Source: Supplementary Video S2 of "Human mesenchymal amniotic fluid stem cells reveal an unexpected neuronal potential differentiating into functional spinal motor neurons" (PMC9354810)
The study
The authors take human amniotic fluid stem cells, expose them in sequence to small molecules and growth factors meant to direct them towards spinal motor neurons, and test the identity and function of the resulting cells.

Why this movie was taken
It shows the contacting co-culture. Mouse C2C12 myoblasts were first differentiated into myotubes in low serum for 5–6 days; stem cells at day 11 of the motor neuron protocol were then seeded directly onto them (ratio 1:2). The paper refers to about 10 days of co-culture, but the exact day of this recording is not given. A companion movie shows myotubes cultured alone. This is a single grey, relief-like transmitted-light view with no fluorescent marker visible, so the two cell types are not distinguished by colour. Frame interval, real duration, magnification and scale are not stated.

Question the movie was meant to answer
What, if anything, do the myotubes do over time when cultured in contact with the stem-cell-derived cells, and where in the field?

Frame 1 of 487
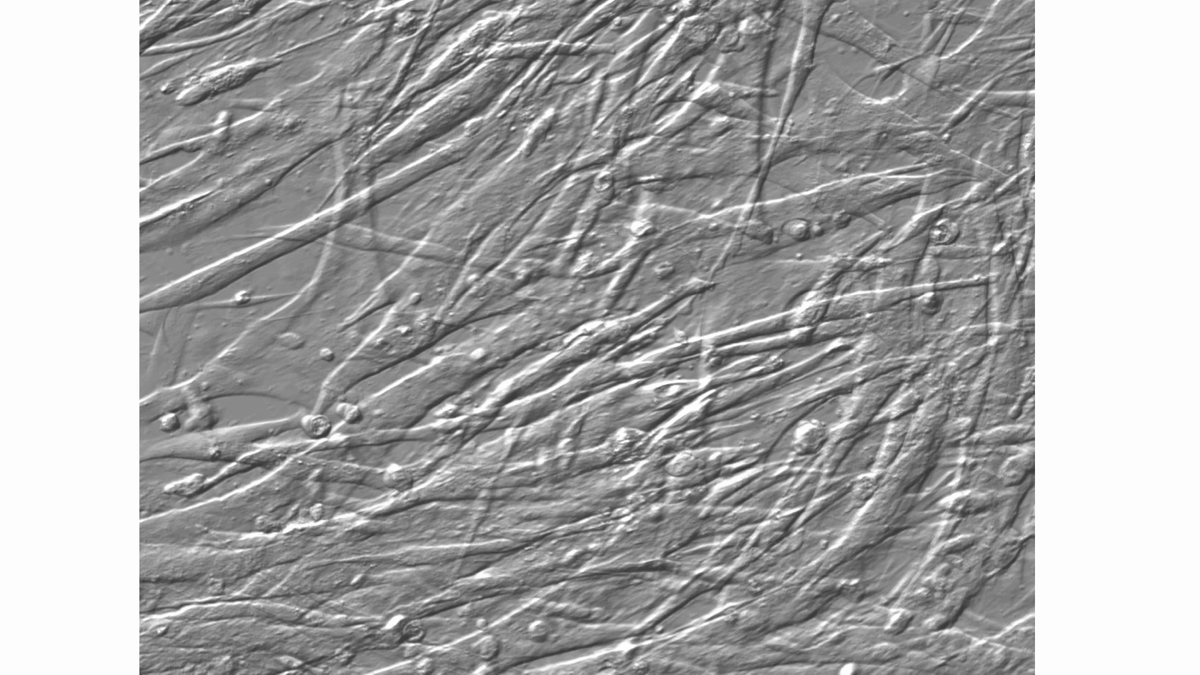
This culture pairs muscle fibres with candidate neurons. C2C12 myoblasts withdrawn from serum leave the cell cycle and fuse into multinucleate myotubes, which assemble sarcomeres, an excitable membrane and calcium stores. In a working nerve-muscle contact, a motor axon releases acetylcholine, receptors depolarise the myotube, calcium leaves the sarcoplasmic reticulum, and actin and myosin shorten the fibre. The human stem-cell derivatives were seeded directly on the muscle, so they could act through synapses, but also through secreted factors, adhesion or by helping myotubes mature. C2C12 myotubes can also twitch spontaneously, so movement alone would not prove innervation; the myotube-only companion movie is the relevant comparison.

Here the muscle layer is well differentiated: long, thick cylinders lie in roughly parallel bundles, as expected when aligned myoblasts fuse end to end, and they cross where bundles of different orientation meet. Flatter cells spread between them, and thin processes run over the fibres; these could be neurites, but slender myotubes or unfused myoblasts would look similar without a marker. Scattered rounded cells are probably loosely attached or dying. One still frame cannot show whether any fibre is contracting; the test is whether particular myotubes shorten repeatedly, and whether neighbours do so together.

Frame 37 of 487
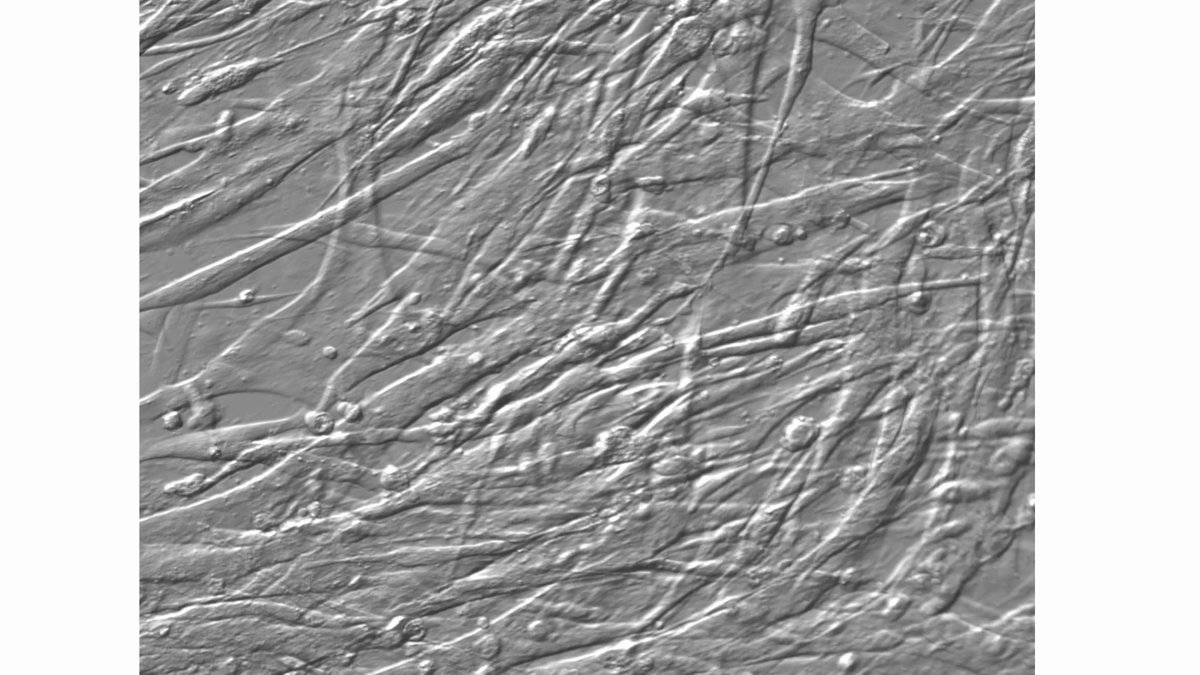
Myotubes in the central bundles have probably begun to contract, dragging the tissue on their right with them. The layer stays almost still until frame 20, when fibres on the right soften and edge slightly outward. By frame 26 the right and lower-right fibres have blurred strongly, which fits the sheet lifting out of focus, and the pull has begun; by frames 32–37 they are sharper again but displaced. The centre and upper right move furthest inward, by about 2% of the field width, and the lower-right edge moves up toward the centre. Cells on the far left move much less, the other way. Such unequal, converging displacement argues against stage drift and for muscle shortening to the left of the most displaced tissue.

Probably, calcium released in some myotubes engages actin and myosin, and adhesions transmit the force through the crossing fibres, so many of the moving cells may be passive passengers. The trigger is unknown: synaptic input and spontaneous firing would look alike. One displacement is not yet a twitch; relaxation and repetition are the next test.

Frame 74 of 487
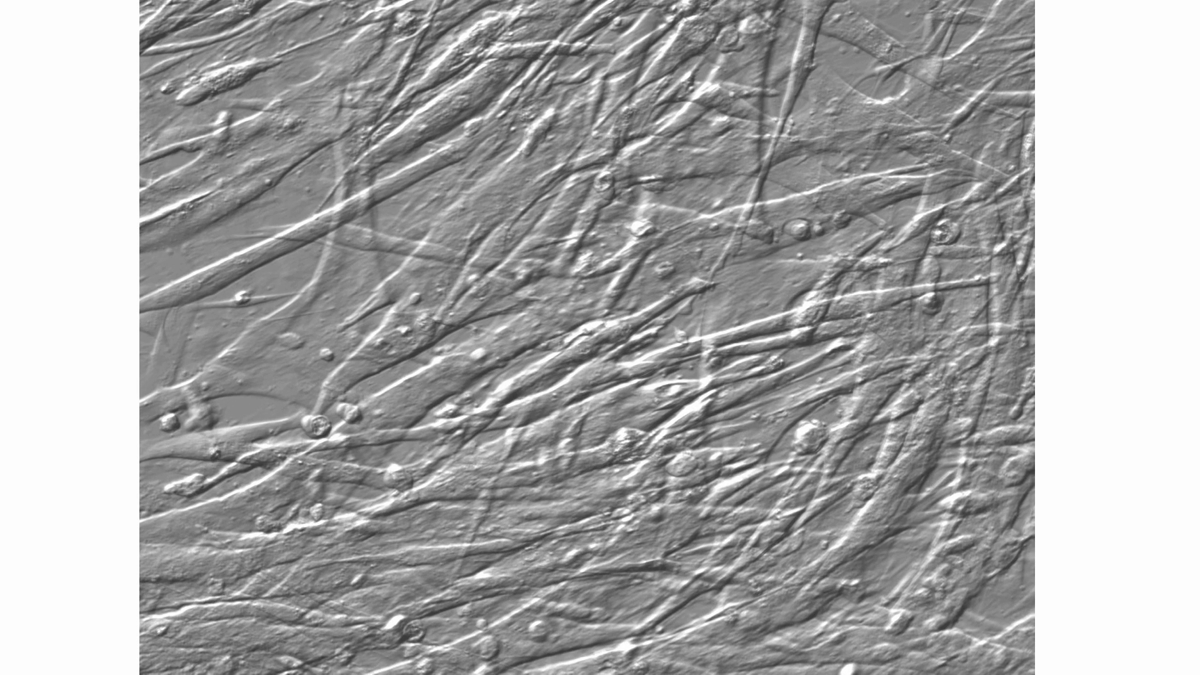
The contracted myotubes have relaxed, completing at least one shorten-and-lengthen cycle and strengthening the case for a real muscle contraction. The rounded cells riding on the right-hand fibres move back outward, the lower edge drops away from the centre, and cells on the far left shift slightly outward in the opposite direction. The sheet spreads from its middle, as it would if a pull were released, whereas stage drift would carry everything one way. Most of this return happens by about frame 55, with the lower-right fibres passing out of focus around frames 43–49, probably as they move in depth. The layer then looks almost still through frame 74.

Underneath, calcium is probably being pumped back into the sarcoplasmic reticulum, so myosin releases actin, and stretched adhesions and neighbouring fibres restore the length. The quiet period suggests that the trigger is intermittent, but neither motor neuron input nor spontaneous firing is excluded, and repetition is still unproven.

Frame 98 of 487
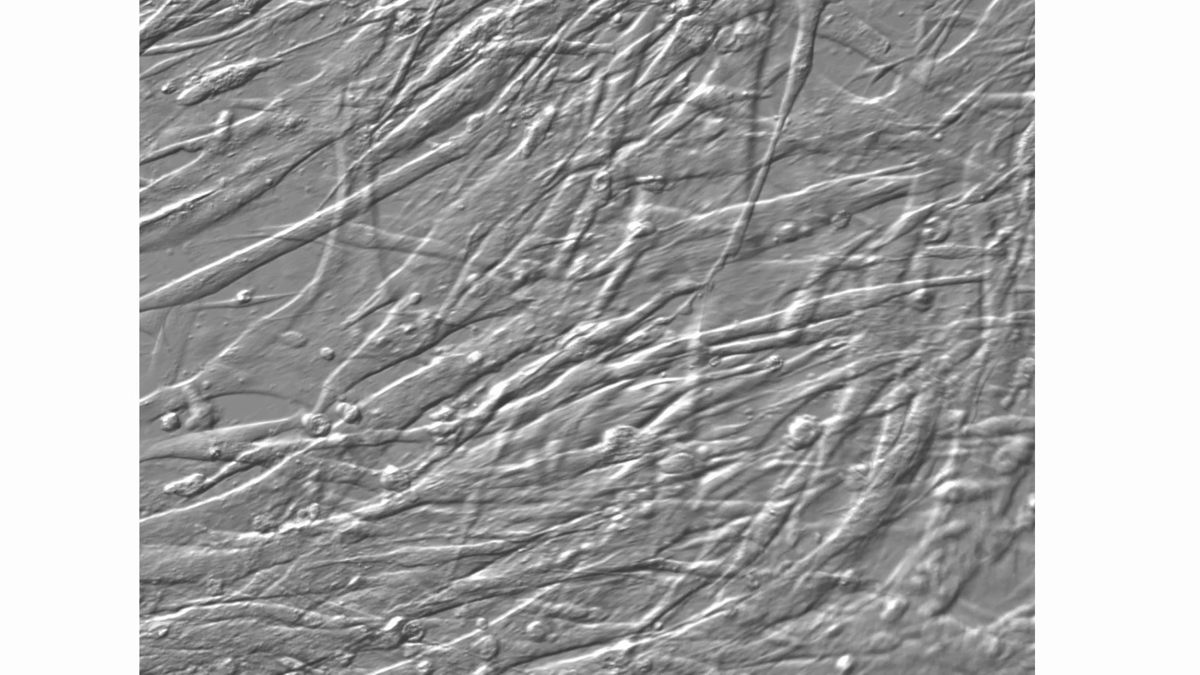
The central myotubes have contracted again, so this looks like repeated muscle activity and not a single detachment or knock. At frame 80 the right-hand fibres soften and edge slightly outward. By frame 86 the rounded cells riding on them jump inward, the lower-right cells move up toward the centre, and the far-left cells move only a little toward them. This is the same converging pattern as the first pull. Shortening is greatest around frame 92, when the thick lower-right myotubes are bowed and sharp again. Fibres in the lower bundle left of centre have then shortened by about 5% along their length and the curved lower-right ones by about 2%, while tissue between them is stretched. By frame 98 the lower-right bundle blurs again and the displaced cells have begun to move back, so relaxation has probably started.

A fresh release of calcium is probably re-engaging myosin, most strongly in the fibres left of centre, so much of the right-hand tissue is probably being towed. Return to the same region suggests a local pacemaker or driven group, but spontaneous myotube firing and motor neuron input both still fit.

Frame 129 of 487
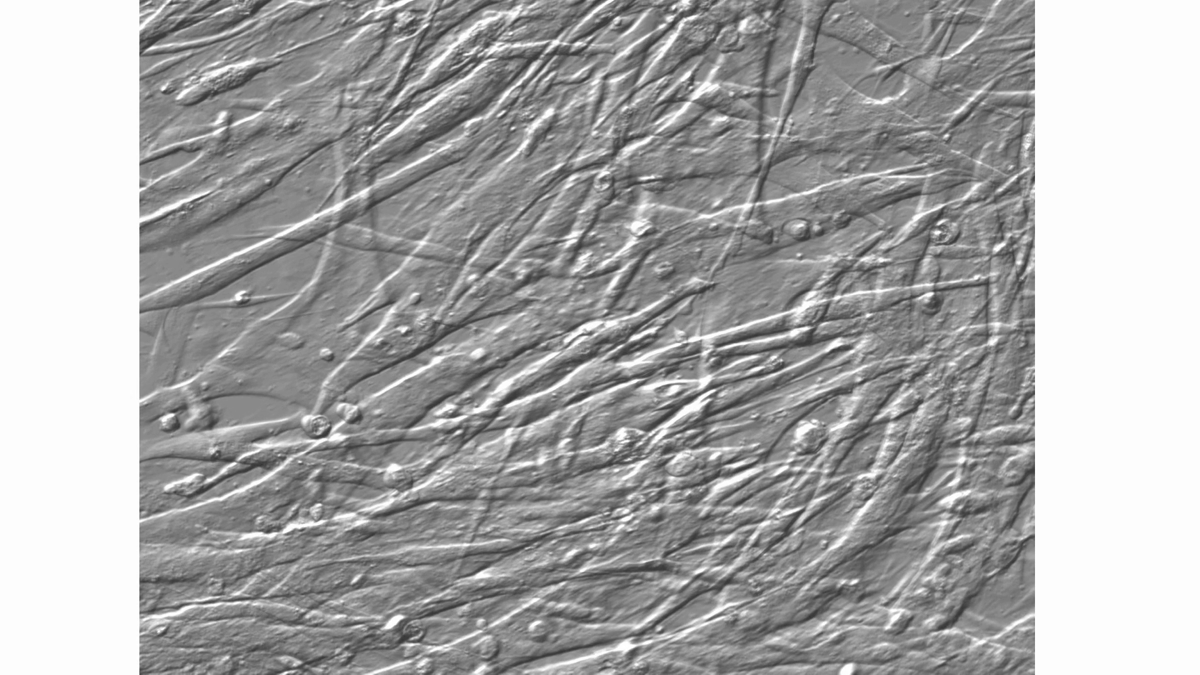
The contracted myotubes have relaxed again, completing a second contraction cycle. The layer is still pulled in at frame 98, though already slackening, with the lower-right fibres out of focus. By frame 108 the rounded cells riding on the right-hand bundles have moved most of the way back outward and the lower edge has dropped away from the centre. By frame 113 the thick bowed myotubes are sharp, as if they had settled back into the plane of the sheet. The far-left cells hardly move, and the layer then stays nearly still to frame 129.

Probably pumping into the sarcoplasmic reticulum lowered calcium until myosin let go, with stretched neighbours and adhesions supplying the recoil. The fibres stay attached, so tearing is unlikely to explain the movement. Two cycles in one region separated by rest suggest intermittent activity, but do not distinguish motor neuron input from a spontaneously firing myotube.

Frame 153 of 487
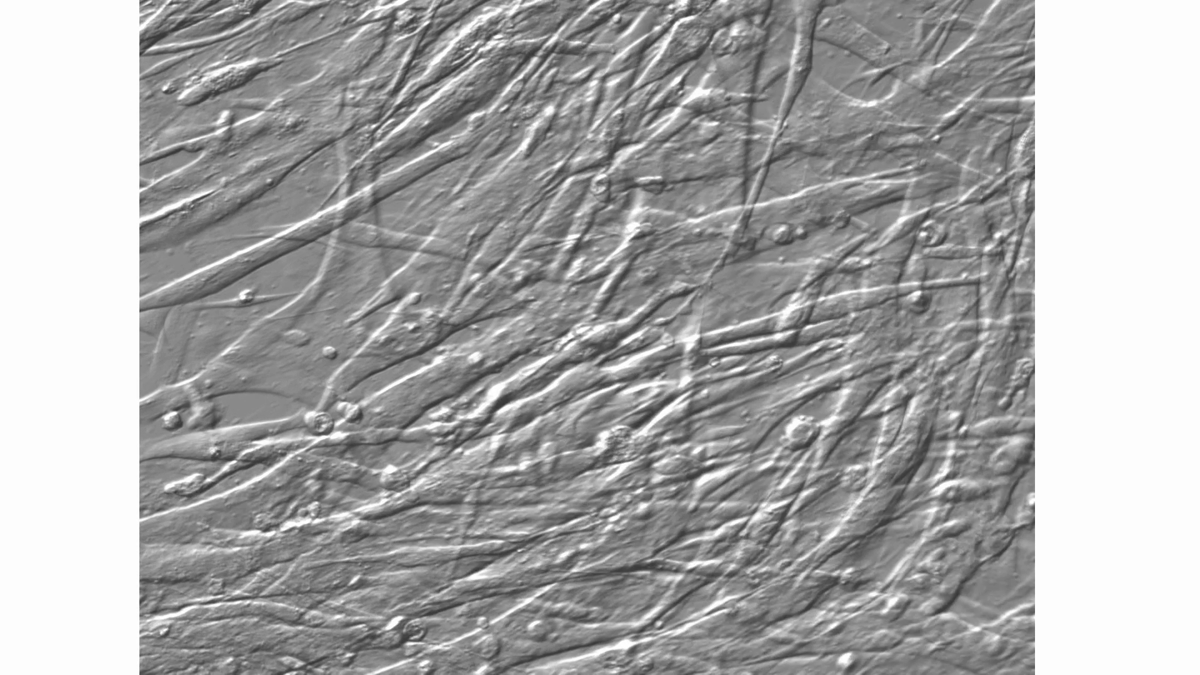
The central myotubes have contracted a third time, which makes recurrent activity in one muscle group the best reading. After resting through frame 140 except for a faint outward creep from 135, the right half of the layer blurs at frames 141–145, most at the lower right, while its cells shift slightly outward, away from the coming pull. The sheet there probably lifts or tilts first. By frame 147 the centre and right have moved inward and the lower edge has risen toward the centre; by 153 the thick lower-right myotubes bow more tightly and are sharp again while still pulled in. Far-left cells move only slightly, in the opposite direction, so whole-field drift still does not fit. Shortening along the fibres is again strongest in the lower bundle left of centre, about 5%.

The small outward movement may be an early tug from muscle beyond the edge of the view, or a tilt of the sheet as the first fibres tense. Tension then probably spreads through adhesions to tissue that is not itself shortening much. The three inward pulls are about 60 frames apart, hinting at a slow rhythm. A pacemaker-like myotube or periodically firing motor neurons could each produce that; three events cannot separate them.

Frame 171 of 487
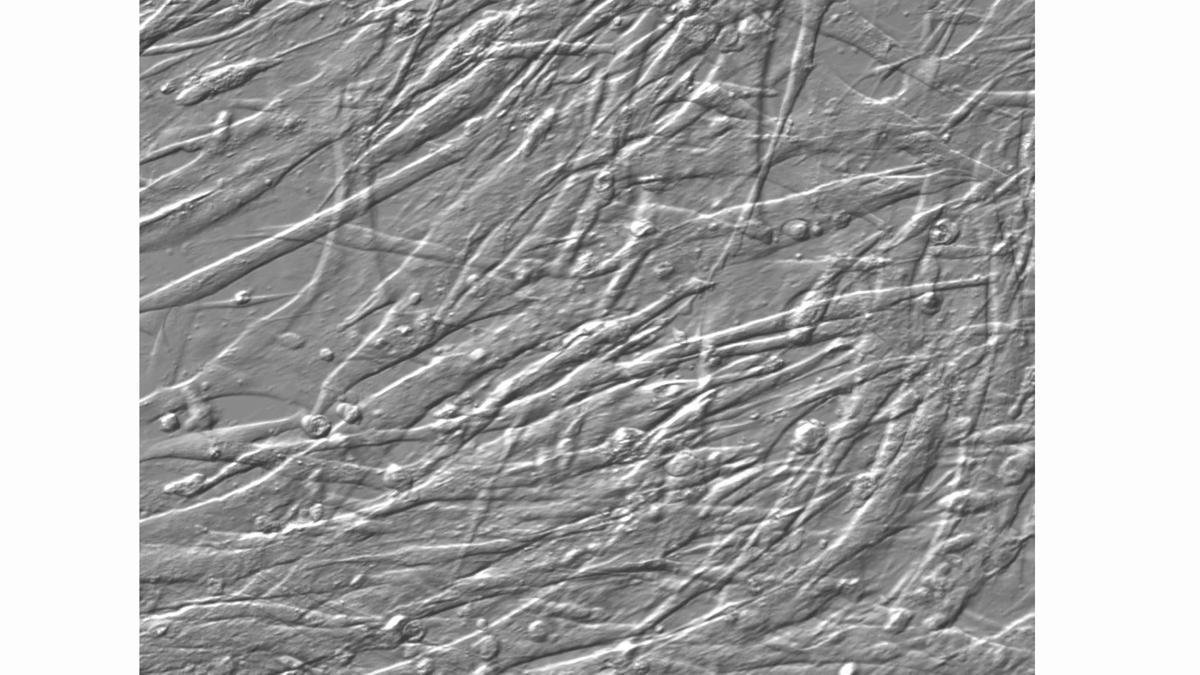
The contracted myotubes have relaxed for a third time, so every pull so far has reversed and the muscle keeps its ability to recoil. The fibres hold their shortened state through frame 156. At frames 159–162 the lower-right bundle passes out of focus while its rounded cells have edged outward only slightly; tissue in the centre has already made nearly half its return. By frame 165 those cells have moved most of the way back and the bundle is sharpening; far-left cells shift slightly the opposite way. The layer is sharp and almost at rest by frame 171.

The strongest blur stays local, so the bundle itself probably changes height as tension falls: calcium is pumped back into its stores, myosin detaches, and unevenly slackening fibres tilt before attached neighbours pull them flat. Similar blurring marked the second release, so it seems to be a regular part of early relaxation.

Three similar cycles point to a stable local driver, but do not show whether it lies in the muscle or in the added cells.

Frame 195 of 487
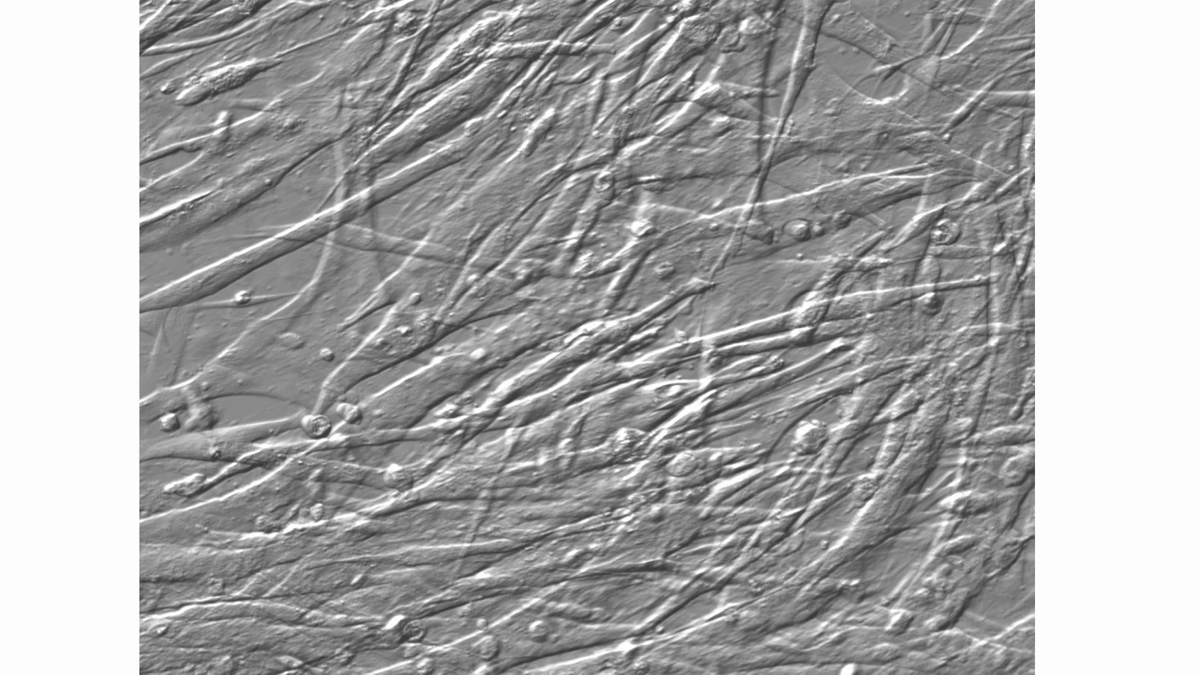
The right-hand myotubes are at rest, in a quiet phase that has now lasted about as long as the ones before the second and third contractions. From frame 171 to 194 the rounded cells riding on the bundles keep their positions after a last trace of recoil, the thick lower-right fibres keep the same gentle curve, and the far-left cells do not shift. At frame 195 the right-hand cells creep very slightly outward, as they did at frame 135 just before the third pull, so the rest may be ending.

The sheet returns to the same resting arrangement after each contraction, so its adhesions seem to be holding without slipping or tearing. Calcium is probably back in the sarcoplasmic reticulum, leaving myosin largely disengaged while the membrane or stores recover, or while the fibres wait for outside input. The earlier pulls began about 60 frames apart, so a regular driver should act again soon after this frame; a much longer silence would weaken the pacemaker-like reading. Even good timing would not tell myotube firing from neuronal input.

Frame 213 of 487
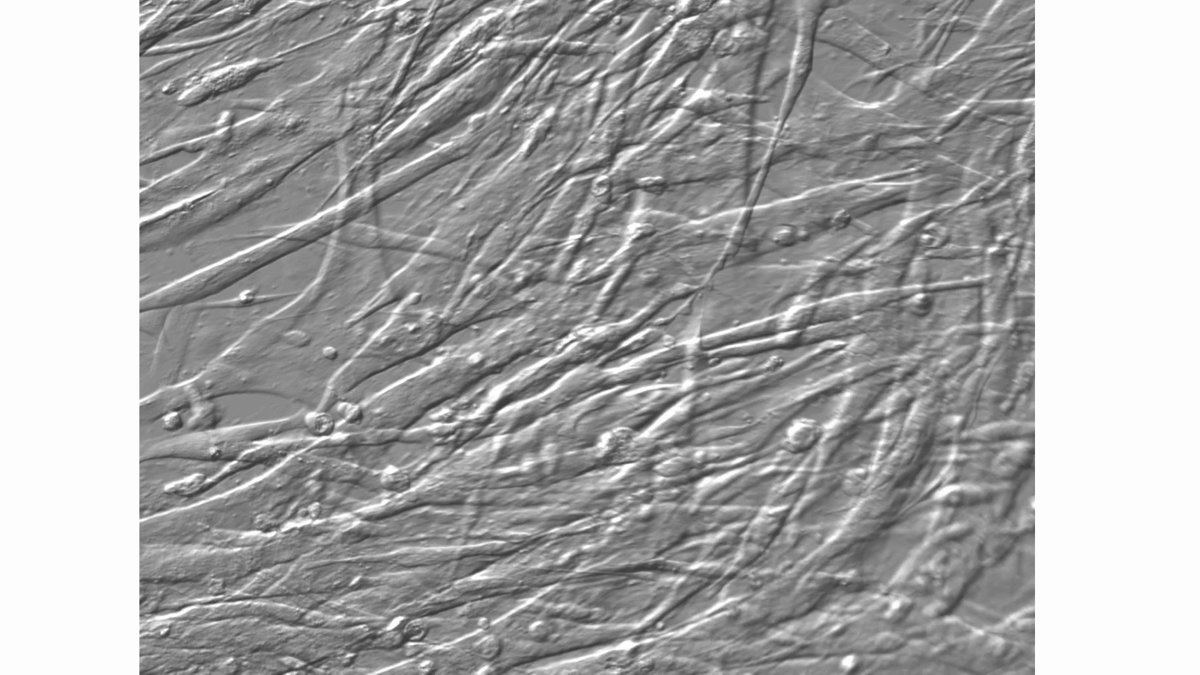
The central myotubes have contracted a fourth time, about when a regular driver should have acted: this pull comes roughly 60 frames after the third, similar to the gap before it. At frame 201 the right-hand fibres blur, most at the lower right, and their cells shift slightly outward. By frame 208, the centre and the rounded cells on the right-hand bundles have jumped inward and the lower edge has risen toward the centre. Far-left cells shift slightly the opposite way and stay sharp, so a whole-field focus change or drift does not fit.

The height change and small outward shift again precede the lateral pull, as in the third cycle. Probably a few myotubes, perhaps some beyond the view, develop tension first and tilt or lift the sheet, then a larger calcium release or recruitment of neighbours shortens the central fibres quickly. The repeated timing strengthens the case for a slow local rhythm, but a pacemaker-like myotube and periodically firing motor neurons remain equally possible.

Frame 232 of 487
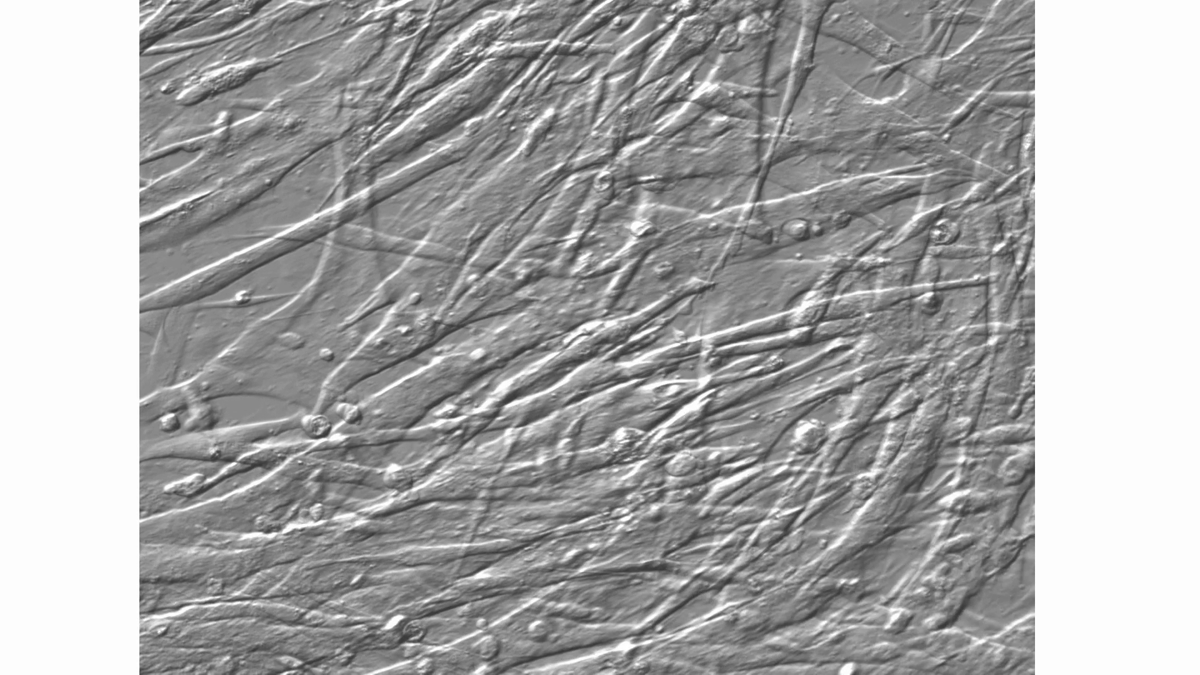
The contracted myotubes have relaxed for a fourth time, in the same order as after the third pull. Shortening was still finishing at the start: by frame 216 the cells on the lower-right bundle had moved slightly further up toward the centre, and the thick bowed fibres had sharpened. By frame 223 the bundle is blurred again while its rounded cells have moved perhaps a quarter of the way outward. By frame 226 those cells are most of the way back and the fibres are sharpening, and by frame 232 the layer is sharp and close to its resting shape.

The bundle is blurred on both sides of a sharp, fully shortened state, so it probably changes height as tension builds and again as it falls. Probably falling calcium frees myosin unevenly, and neighbours and adhesions then pull the fibres back. Such a repeatable release suggests unfatigued muscle, but not whether a motor neuron or the myotube itself sets the rhythm.

